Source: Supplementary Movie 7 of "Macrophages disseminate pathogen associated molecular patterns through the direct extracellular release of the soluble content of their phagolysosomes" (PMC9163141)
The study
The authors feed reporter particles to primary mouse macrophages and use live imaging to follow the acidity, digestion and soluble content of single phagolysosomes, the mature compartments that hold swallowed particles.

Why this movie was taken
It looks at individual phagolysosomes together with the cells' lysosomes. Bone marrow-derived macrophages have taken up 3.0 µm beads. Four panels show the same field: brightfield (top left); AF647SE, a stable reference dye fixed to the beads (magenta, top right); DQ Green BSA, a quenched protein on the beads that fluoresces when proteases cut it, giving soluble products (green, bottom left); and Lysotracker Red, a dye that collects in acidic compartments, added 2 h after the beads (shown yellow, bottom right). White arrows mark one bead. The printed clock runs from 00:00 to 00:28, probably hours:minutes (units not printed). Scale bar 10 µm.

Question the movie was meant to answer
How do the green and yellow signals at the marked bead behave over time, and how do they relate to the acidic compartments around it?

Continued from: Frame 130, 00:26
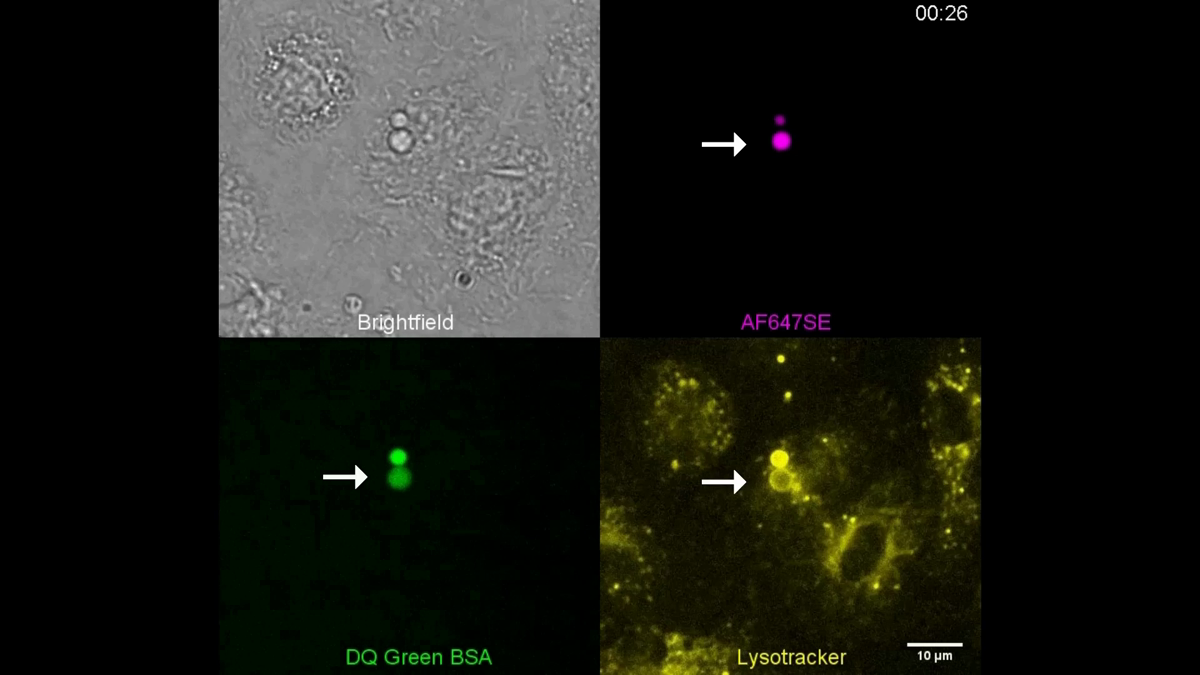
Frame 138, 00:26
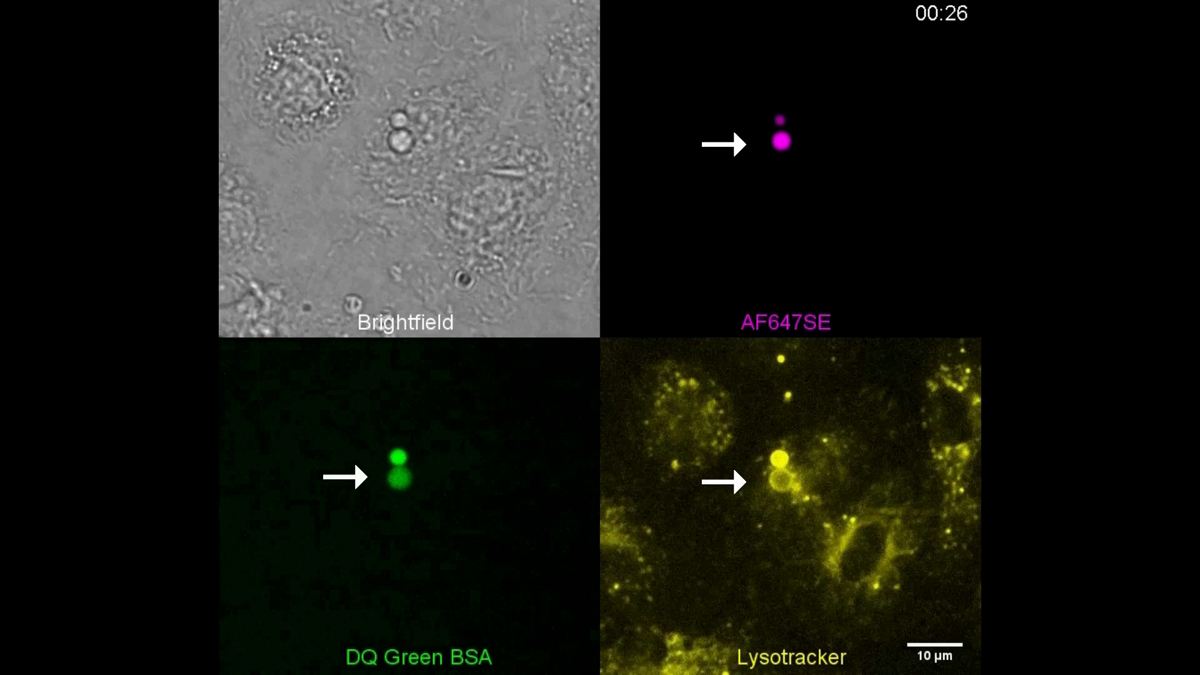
The phagolysosome shows no new behaviour here: the clock still reads 00:26, and the beads, lysosomes and cell outlines match, so this is almost certainly the same recorded time point held on screen. The continuous Lysotracker ring and reduced DQ Green therefore add nothing about whether acid is still returning.

The apparent resealing does not by itself tell us whether the contents went to the cytosol or outside the cell. The fluid film around a 3 µm bead is probably only a few cubic micrometres, so its product would be diluted a hundredfold or more in the macrophage and could vanish at this display setting. In other work, damaged macrophage lysosomes leaked Lysotracker and the lysosomal population recovered it after the damaging agent was removed [PMC7507578], so membrane damage could also be followed by renewed acidification. Brief fusion with the plasma membrane and closure would look the same here.

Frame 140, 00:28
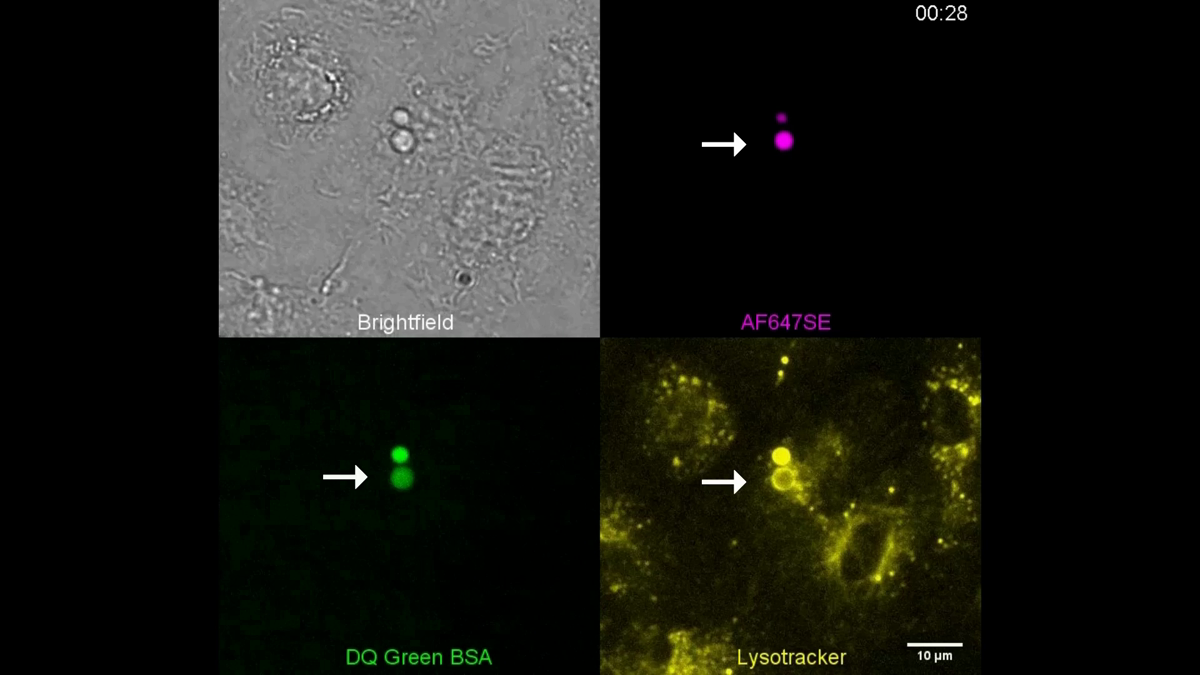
The marked phagolysosome is still rebuilding its acid, and this is the clearest step of the recovery. Above the surrounding haze its Lysotracker ring gains about a third since 00:26, while Lysotracker in the other macrophages hardly changes. The ring is sharp and closed all the way round, including the side away from the lysosomes. It now looks about as bright as at 00:12, just before the loss. The other macrophages have become 65 to 85% brighter since then, however, so relative to them it is restored only about halfway, and the dye cannot give its pH. This best fits a resealed membrane with working V-ATPase, perhaps helped by fusing lysosomes. The smaller bead's Lysotracker is too saturated to serve as a control.

DQ Green has not recovered alongside the acid and stays near its reduced level. The compartment has therefore regained protons without visibly refilling with cleaved product, perhaps because most of the cleavable substrate was already used, proteases were lost too, or cleavage needs longer.

The compact clump has spread back into a taper that still touches the rim, with a few puncta trailing toward the neighbouring macrophage. Lysosomes moving along microtubules or a fragmenting tubule could both do this. With no detectable DQ Green there, the movie ends without showing that this acidic material received the lost contents or fused to restore the acid.

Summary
Macrophages digest swallowed particles in phagolysosomes, where V-ATPase makes the lumen acidic and lysosomal proteases cut the cargo. From 00:00 to 00:12 the marked phagolysosome kept a Lysotracker rim and strong DQ Green, so it held acid and cleaved product while lysosomes beside it gathered and scattered every few minutes. Between 00:12 and 00:14 DQ Green fell by at least a third from a saturated level and the Lysotracker rim by about half, while AF647SE stayed bright and the adjoining smaller bead kept its signals. The bead therefore stayed in the cell while soluble contents probably escaped through a brief opening in the membrane. DQ Green then stayed near its reduced level, probably bound to the bead. A weak Lysotracker ring at 00:16 to 00:22 rose no faster than the dye in other cells; it then outpaced them by 00:24 and again by 00:28, when it looked about as bright as before the loss. The other macrophages became 65 to 85% brighter over the same time, so recovery relative to them is about half. The membrane probably resealed and regained acid.

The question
The movie answers this partly. The timing is clear: DQ Green and Lysotracker are strong through 00:12, fall together by 00:14, and then separate, as the acidic ring returns by 00:28 while DQ Green does not. The two-minute interval hides which fell first. The relation to nearby acidic compartments is less clear. Lysotracker-positive material touches or nearly touches the bead before the loss (00:08), merges with it at the loss (00:14) and stays there during recovery (00:24 to 00:28), yet never carries distinct DQ Green. Contact alone therefore did not predict the loss. The authors' caption calls the loss eructophagy and states that phagolysosomes can fuse with lysosomes immediately afterwards. The acidic material at the rim and the returning ring fit that, but no fusion, budding or transfer is resolved, and pumping behind a resealed membrane would look the same. Nor does this movie show the route of escape. Supplementary Movie 4, where a membrane-impermeable substrate entered a phagolysosome for a few minutes, favours an opening to the medium.

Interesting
1. Acid returns without product. The bead's substrate may be mostly used up, proteases may have escaped, or cleavage may need longer. In Supplementary Movie 3 (IFN-γ-activated macrophages), DQ Green stays low for about half an hour after such losses and rises partly on a few beads as their pHrodo recovers, so slow rebuilding is plausible. The mismatch here is fairly sure; its cause is a guess. A ratiometric pH probe with an activity-based cathepsin probe, followed longer, would separate these.

2. The loss spares an adjoining phagolysosome, apparently in the same cell, as it does in Supplementary Movie 3, where beads in one group lose DQ Green one at a time. A local membrane injury or exocytic fusion is likelier than a cell-wide failure of pumping. I am confident of the selectivity, not the cause. Galectin-3 and ESCRT reporters would reveal damage and repair; a surface-exposure probe would reveal fusion with the plasma membrane.

3. The smaller bead's Lysotracker changes from a rim to a bright disc by 00:22, but it brightens from the first minutes, before its neighbour empties, and the other cells brighten too. Continued dye loading towards saturation is the likeliest reason, so this is not evidence that it received its neighbour's contents. Unsaturated imaging with a membrane marker such as LAMP1, and dye loaded to a steady level beforehand, would test whether it also gained acidic fluid.

